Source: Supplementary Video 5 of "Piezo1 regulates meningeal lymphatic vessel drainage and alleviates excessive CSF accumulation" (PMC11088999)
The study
The authors alter the mechanically activated channel Piezo1 in lymphatics, genetically or with the agonist Yoda1, and test what this does to lymphatic vessels and to drainage of brain fluid.

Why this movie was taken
It is the fifth of six films of one collecting lymphatic vessel, from mouse flank skin between the axillary and inguinal lymph nodes. The vessel was surgically isolated, cannulated on glass pipettes and held at 3 cmH2O. The same vessel was filmed in plain Krebs buffer, with Yoda1, then after 20 min of L-NAME (an inhibitor of endothelial nitric oxide synthase, eNOS). This film was taken immediately after superfusion of Krebs buffer with both 2 µM Yoda1 and 100 µM L-NAME; the sixth is 5 min later. Single greyscale view, inverted microscope, no fluorescent marker. The methods give 37 °C and camera recording at 30 Hz; mouse genotype, movie duration, playback speed and scale are not stated.

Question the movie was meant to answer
With eNOS inhibited, how do the vessel's diameter and spontaneous contractions behave just after Yoda1 is added?

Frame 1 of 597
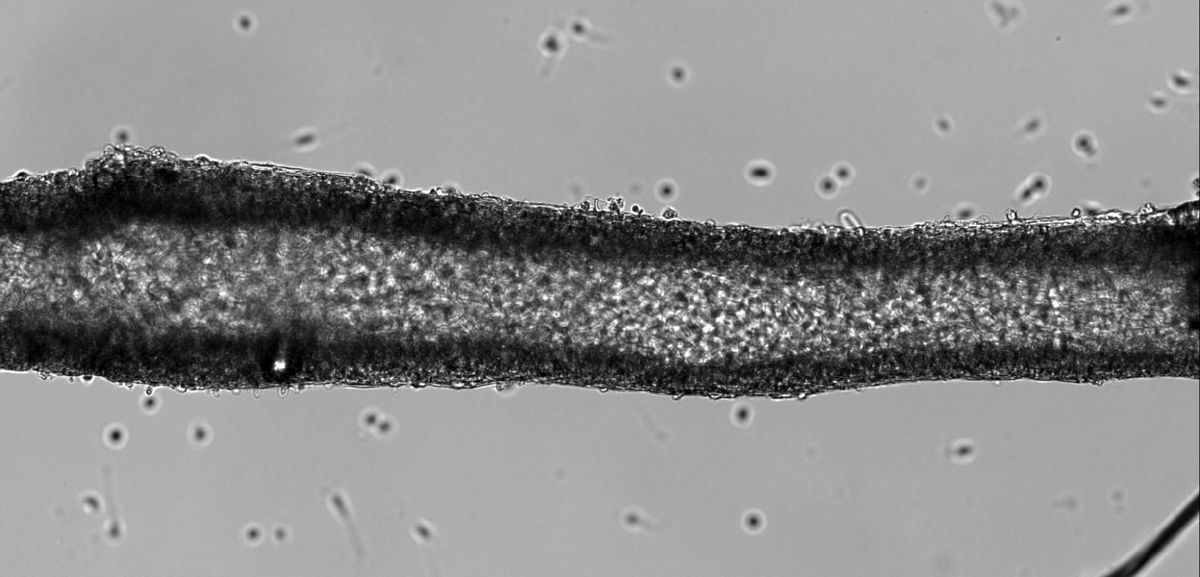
This is a collecting lymphatic, a tube that pumps lymph with its own wall. Endothelium lines the lumen and forms the one-way valves, and lymphatic muscle wraps around it. In such vessels, muscle cells depolarise spontaneously, Ca2+ enters through L-type channels, and the action potential spreads through gap junctions, so a segment twitches almost as one and then refills. Tone between twitches sets the resting diameter.

Endothelial Piezo1 can admit Ca2+ and activate eNOS; the nitric oxide then relaxes muscle and can weaken or slow its beat. Yoda1 opens Piezo1 without added flow, while L-NAME removes the eNOS arm. Dilation or loss of beating here would point to another route, such as prostanoids, hyperpolarisation or Piezo1 in other wall cells; persistent pumping would support dependence on NO.

The vessel is pressurised and its lumen is open along the whole segment, somewhat wider at one end. The wall looks thick and its cells densely mottled across the lumen, which probably reflects appreciable muscle shortening, although refraction at the curved edges exaggerates wall thickness. No valve leaflets are clear. One frame cannot separate steady tone from a twitch in progress, so diameter changes over the next frames must decide.

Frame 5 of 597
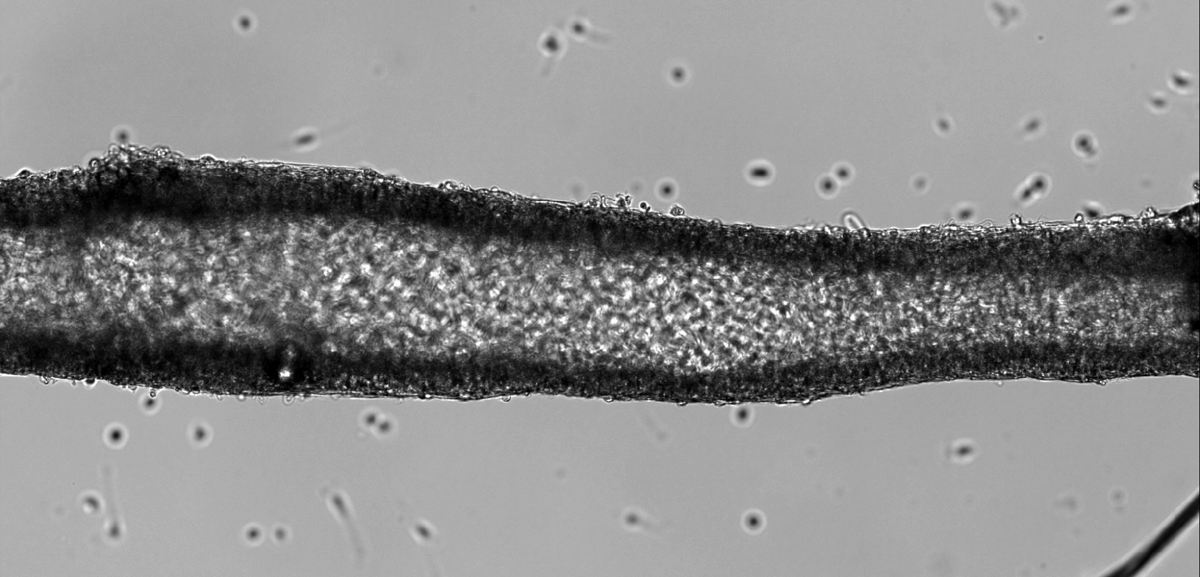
The lymphatic muscle is relaxing along most of the segment, and the 3 cmH2O pressure is re-expanding the lumen. The middle and the wider end swell steadily, their inner walls separating and the dark wall bands thinning. Frame 1 therefore probably caught the vessel late in a twitch rather than at its resting diameter, so part of that thick wall was temporary shortening.

By the last frame the opposite, narrower end is doing the reverse: its lumen is slightly smaller, its mottling is more compressed, and wall landmarks in the rest of the vessel have shifted a little toward it. That suggests muscle there is starting to contract while its neighbours are still filling, perhaps the start of a new wave; lymph displaced from there could add to the filling. The change is small and needs following.

Early on, then, Yoda1 with eNOS blocked has not frozen the wall. Rate and lasting tone cannot be judged yet.

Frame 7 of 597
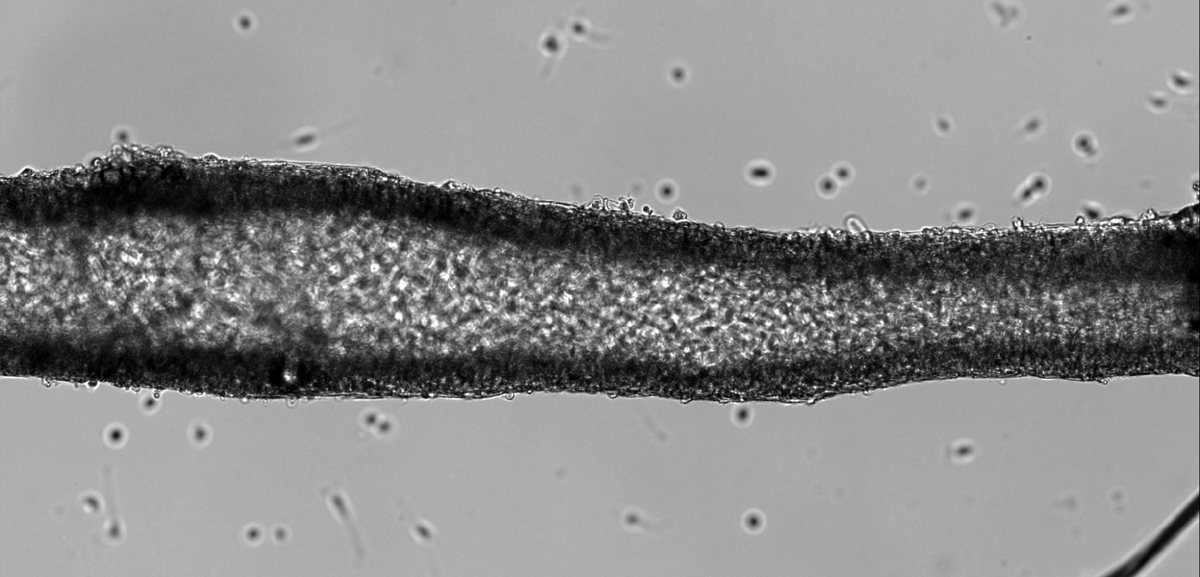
The lymphatic muscle is now contracting as a wave that has spread from the narrow end into the middle of the segment. There the lumen, which was filling before, now narrows: its inner walls draw together, the dark wall bands thicken and the mottling packs more finely. The wider end has not joined in and still bulges slightly, probably by finishing its relaxation and receiving lymph pushed from the contracting part.

Wall landmarks, including those at the wide end, keep sliding toward the narrow end, as expected if shortening muscle pulls the relaxed wall along its length. This strengthens the earlier suspicion of a new beat starting there. The ordered spread fits an action potential passing between muscle cells through gap junctions, though no voltage or Ca2+ is measured here.

So just after Yoda1, with eNOS blocked, the wall can still relax, start a new contraction and conduct it. Beat strength and rate remain open.

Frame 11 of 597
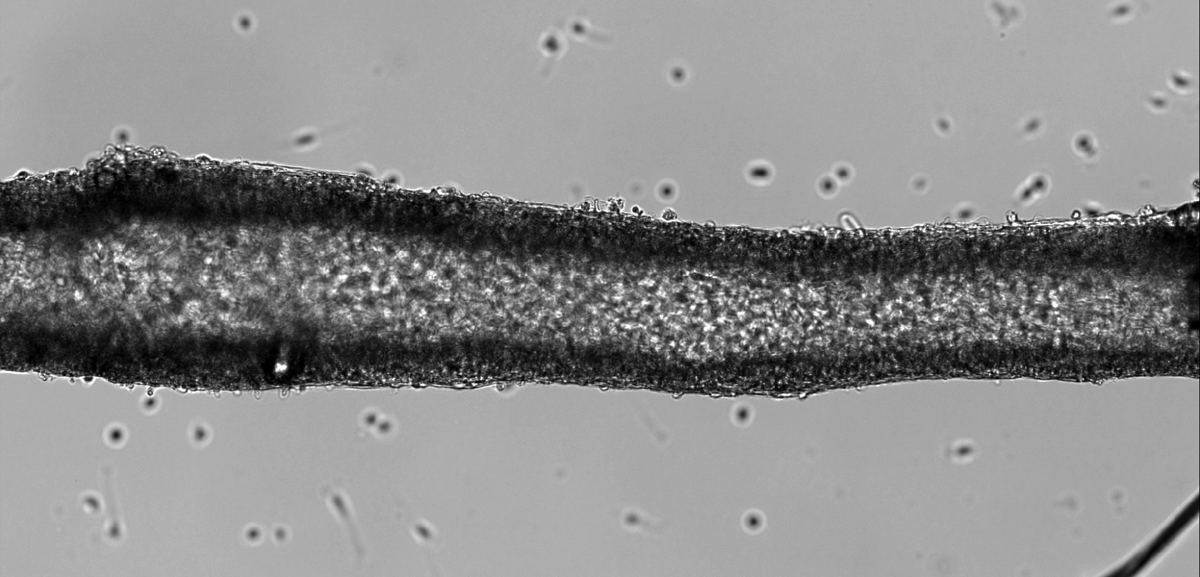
The contraction wave has now reached the wide end, while the narrow end, where the beat appeared first, has begun to relax. Muscle around the wide end shortens: its inner walls draw together, the dark wall bands thicken and the outer wall pulls in, slowly at first, then fastest midway as force builds. Meanwhile the narrow end reopens, with thinner wall bands and coarser, more spread mottling. Relaxation therefore follows contraction in the same direction, as expected if each patch of muscle is excited in turn and then clears its Ca2+. Lymph displaced from the wide end may help refill the narrow end.

Wall landmarks, which had been sliding toward the narrow end, now shift back toward the wide end. This reversal supports the idea that contracting muscle tugs its relaxed neighbours lengthwise.

Conduction thus spans the whole visible segment despite Yoda1. The lumen narrows only partly and never closes. The outer wall at the wide end nevertheless pulls in by about 7–8%, about as much as in the plain-Krebs film of the same vessel, so this beat does not look weakened.

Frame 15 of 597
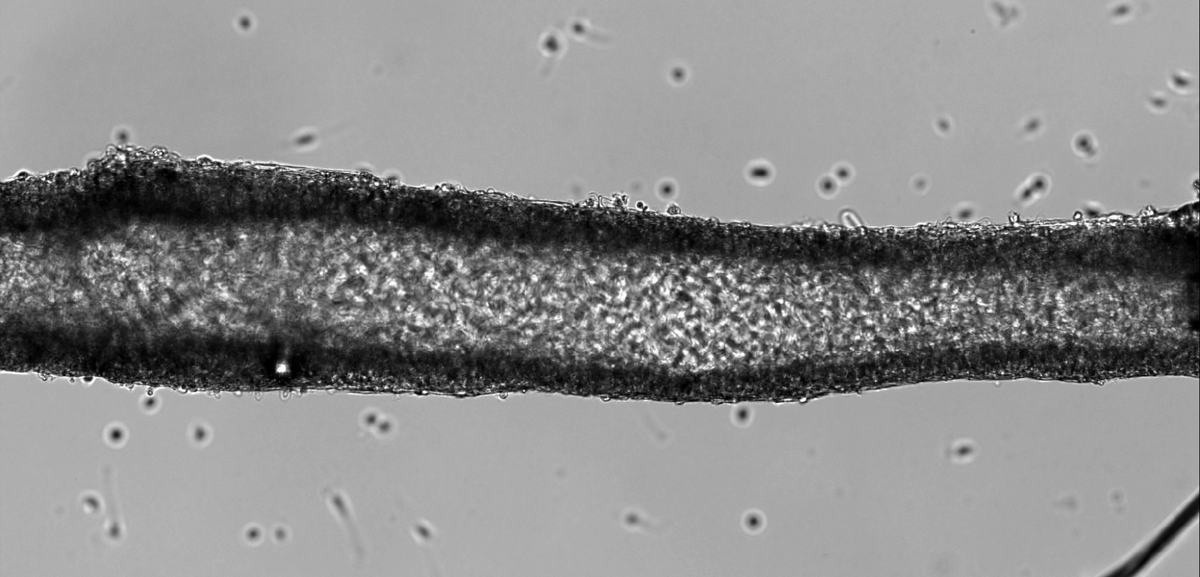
The muscle in the middle of the segment now relaxes and refills, while the narrow end finishes reopening and then begins to contract again. Mid-segment, the inner walls move apart, the lower outer wall bulges out and the mottling coarsens; the wide end reaches its tightest and reopens only slightly. The narrow end keeps widening until about frame 13, then its wall bands thicken and its lumen shrinks. Wall landmarks in the middle again slip toward it.

This repeats the pattern at frame 5, so the vessel is probably starting another beat from the same side, with a pacemaker there or just out of view. The narrow end contracts before the rest has fully refilled, which may limit filling.

The repeat comes after about eleven frames. At 30 frames per second that would be nearly three beats per second, implausibly fast for a mouse lymphatic, so the film is probably time-compressed. The companion Krebs film has almost the same number of frames and is said to last about 2 min; if this one does too, the vessel beats roughly 27 times a minute. Rhythmic pumping thus persists just after Yoda1 with eNOS blocked.

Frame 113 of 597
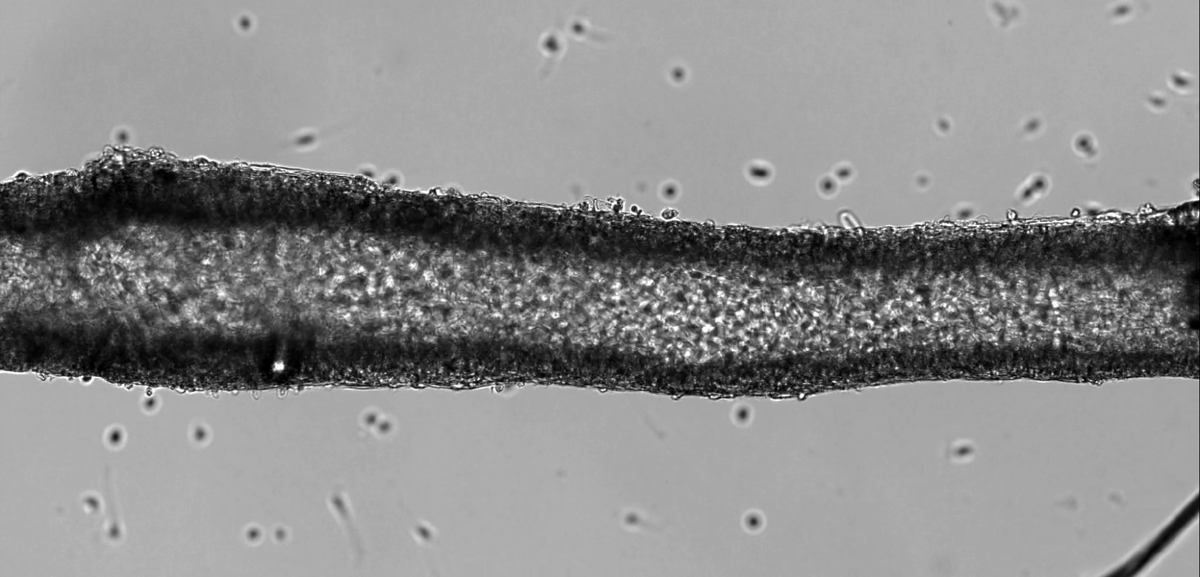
The lymphatic muscle keeps beating in the same ordered way after about nine more cycles, so Yoda1 with eNOS blocked has not stopped the pacemaker or conduction. In the latest cycle the middle refills, the narrow end contracts, and the squeeze moves through the middle while the wide end bulges, then contracts in turn. In the current frame the narrow end has reopened while the middle and wide end are still narrowed.

At its fullest, the middle matches its width at frame 15, with similarly thin wall bands and coarse mottling. The wall has therefore neither lost tone nor tightened lastingly, and the squeeze remains partial.

The pacemaker has slowed. Beats came every ten to eleven frames until about frame 70, then the interval lengthened step by step to about thirteen, a drop in rate of about a fifth. Yoda1 need not be the cause: the same vessel in plain Krebs drifts between about eleven and fifteen frames per beat. Steady filling and conduction fit a Yoda1 effect that needs NO, but slow drug arrival could look the same.

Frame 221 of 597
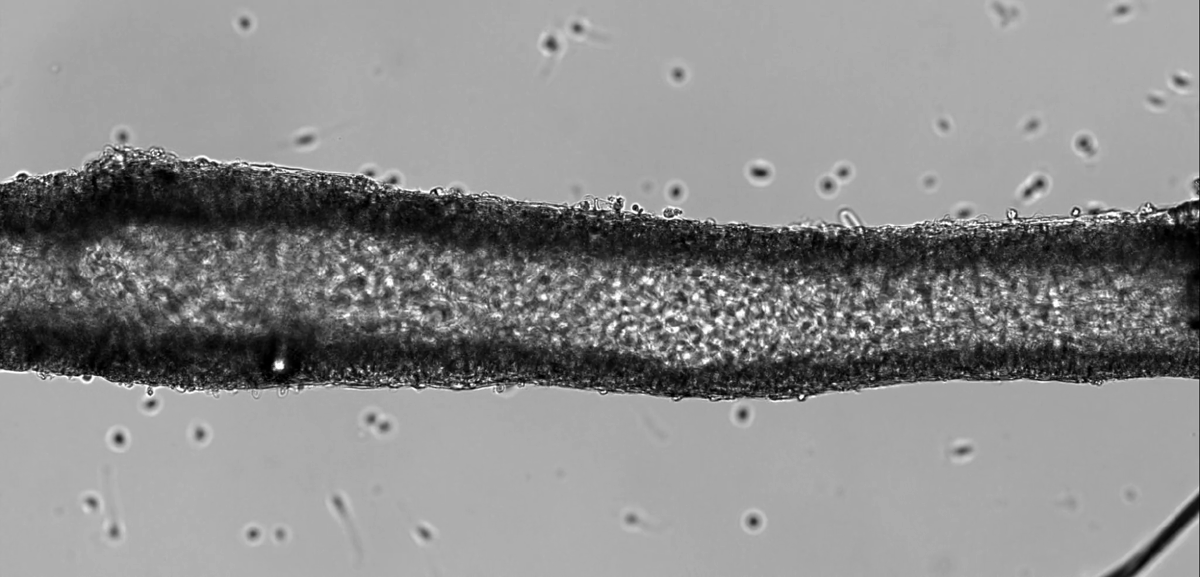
The lymphatic muscle has settled into a steady rhythm: about a hundred frames later it still contracts from the narrow end, through the middle, to the wide end. In the latest cycle the middle refills within a few frames and the narrow end tightens while the wide end is still bulging. The squeeze then crosses the middle and eases off gradually, leaving the wall almost exactly as at frame 113.

The cycle again takes about fourteen frames, so any early slowing has not progressed. In other work, the mouse lymphatic pacemaker depends on IP3-receptor Ca2+ release and ANO1 chloride channels in muscle, and pressure sets its pace; constant pressure probably holds it steady here.

The middle refills to a similar width and squeezes only partly, as before. Neither growing dilation nor fading beats appear, so there is no sign yet of Yoda1 acting through prostanoids or hyperpolarisation. A slower effect remains possible.

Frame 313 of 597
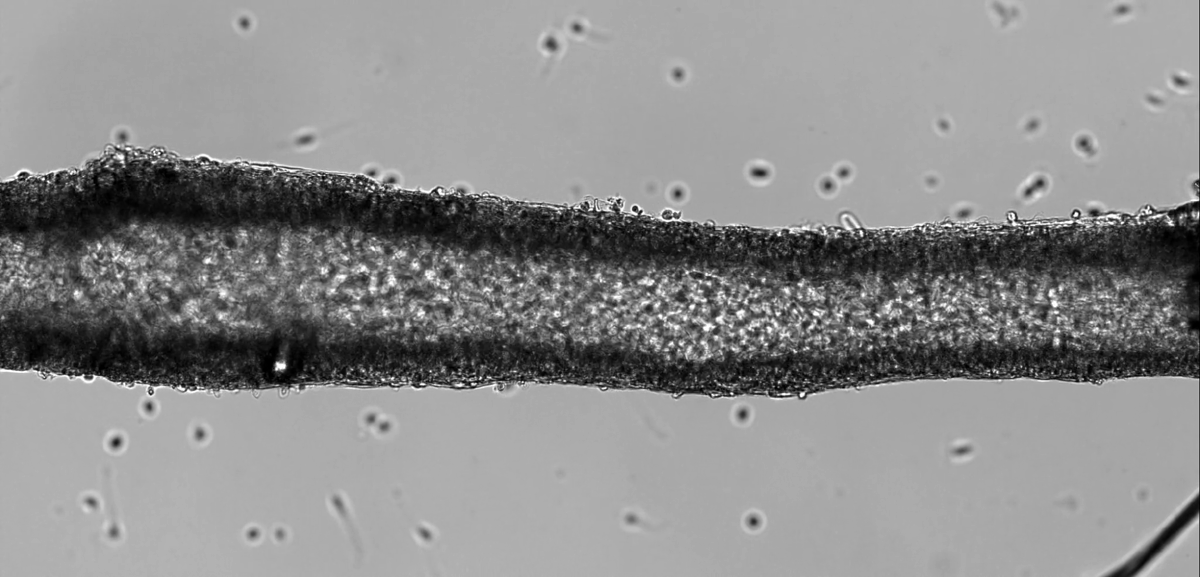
The lymphatic muscle is still pumping in the same regular, ordered way halfway through the film, with no build-up of dilation, constriction or fatigue. The newest cycle again takes about thirteen frames: the middle refills, the narrow end tightens while the wide end swells to its fullest, then the squeeze crosses to the wide end. The current frame catches the wall a little earlier in its cycle than frame 221, so its slightly narrower middle reflects timing rather than added tone.

The wide end starts to contract almost as soon as it has filled, with little rest at full width. Each excitation therefore follows closely on the last, probably because the pacemaker depolarises quickly again. In other work, nitric oxide acting through cGMP inhibits this pacemaker (PMC7763507), so eNOS block could be expected to quicken the beat. In this vessel the gain is small at most: its films average about 13 frames per beat in plain Krebs and between 12 and 13 with L-NAME alone, so the brisk pace is mostly the vessel's own.

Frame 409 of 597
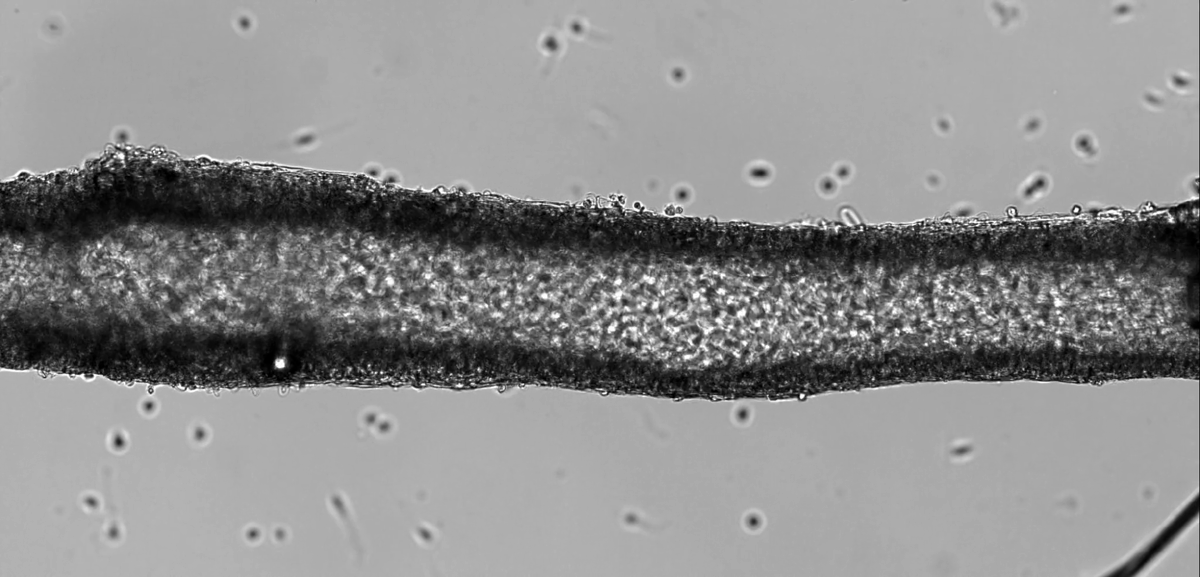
The lymphatic muscle keeps its rhythm and path of spread, so the pacemaker and cell-to-cell coupling still work well past the film's midpoint. The cycle remains about thirteen to fourteen frames, with no lasting dilation or constriction. The current wall is slightly further into refilling than at frame 313, and the narrow end and middle bulge are more open because the beat was caught later.

The muscle between the middle and wide end fills and tightens within a few frames each, then stays near its narrowest for several more. That hold is probably sustained contraction: in other work, the action potential's plateau keeps L-type channels admitting Ca2+. Slow cross-bridge release or wall viscosity could add to it.

The narrow end reopens while the wide end is still squeezed, so the two ends work out of step. Some lymph probably shifts between them rather than leaving. These beats thus show preserved excitability, but not how well the vessel pumps.

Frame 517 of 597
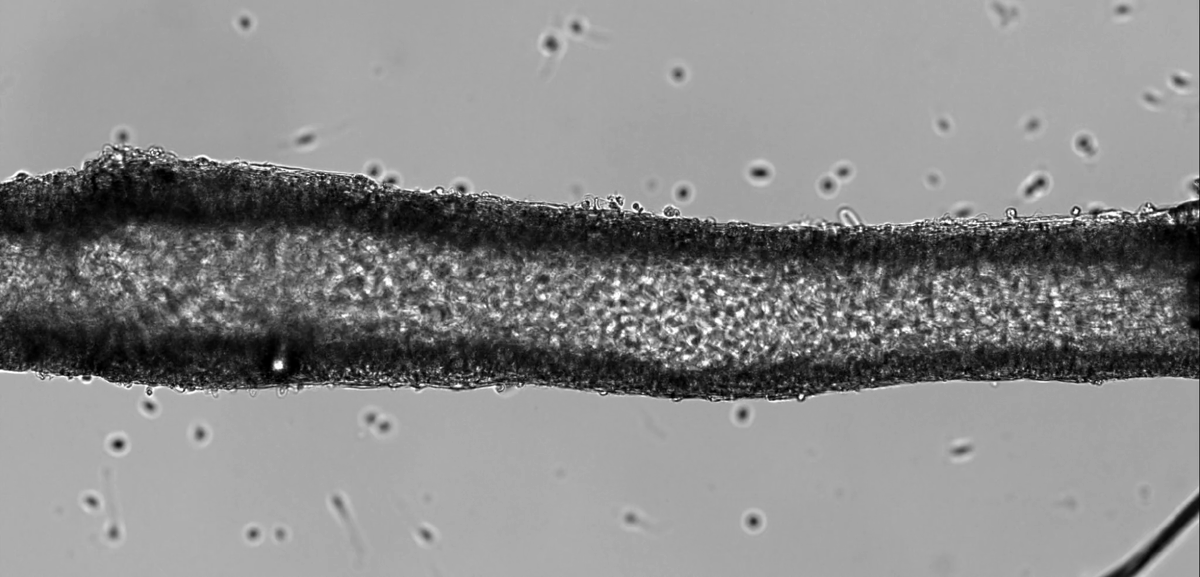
The lymphatic muscle is still pumping late in the film, with no gathering dilation, lasting constriction or loss of excitability. The wall almost matches its state at frame 409, and the squeeze still passes from the narrow end to the wide end.

The pacemaker has quickened again. Beats came every thirteen frames or so until about frame 450, then the interval shortened step by step, and the latest cycle takes between ten and eleven, as at the start. Because the change is gradual and reversible, with conduction intact, it looks like a drift in pacemaker rate rather than damage or dropped beats.

The wide end stays narrowed for a few frames, refills over about four, then tightens as the narrow end reopens. Refilling is a little faster than in the slower beats. Once muscle activation falls, the pressurised wall yields readily.

Within this film, then, opening Piezo1 with eNOS blocked leaves diameter and pacing largely intact. That fits a Yoda1 effect that needs nitric oxide, but incomplete drug delivery or a slow response remains possible until the five-minute film.

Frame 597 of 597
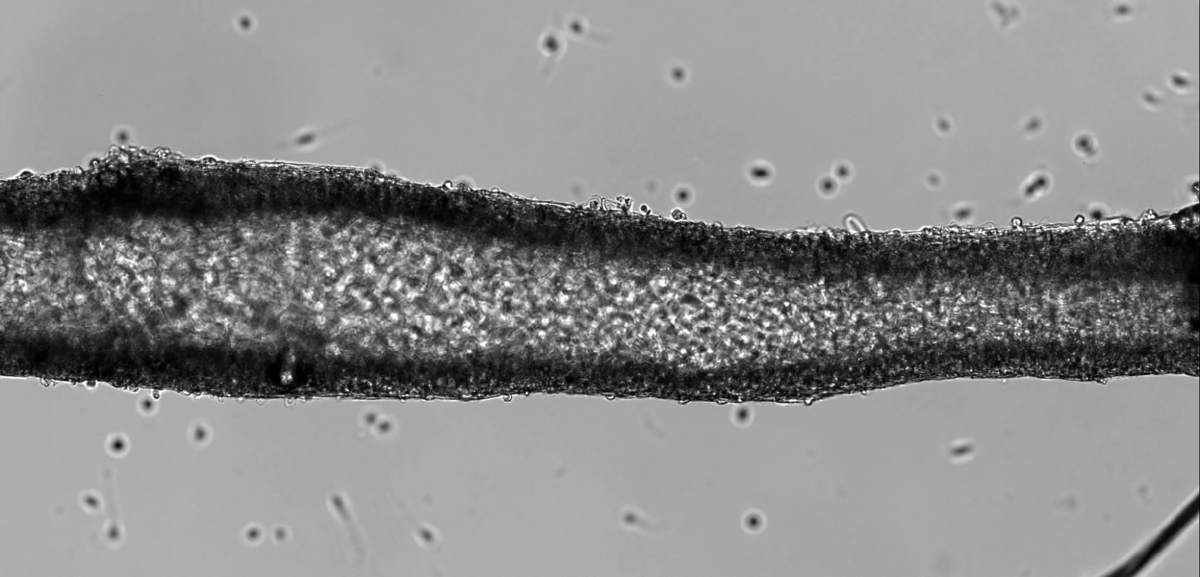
The lymphatic muscle ends the film still pumping, with a fresh beat under way. The narrow end is contracting, with its lumen squeezed and its wall bands thickened, while the wide end is relaxed and near its fullest. Wall landmarks there are again drawn toward the contracting end.

In the cycle just before, the squeeze took about five frames to cross to the wide end, nearly half a cycle. The wide end then stayed narrow briefly and refilled over about five. Muscle activation probably decays progressively as Ca2+ is cleared, letting pressure reopen the wall in step.

The beat held at ten to eleven frames per cycle through this stretch, as at the start, with only the last cycle slightly longer. The wall returns to nearly the same filled width each time.

Just after Yoda1 with eNOS blocked, then, the vessel neither dilates progressively nor stops beating. In the films of the same vessel given Yoda1 alone, the filled vessel is wider and the beats are few, with long pauses. The contrast fits a need for endothelial NO, though one vessel cannot prove it.

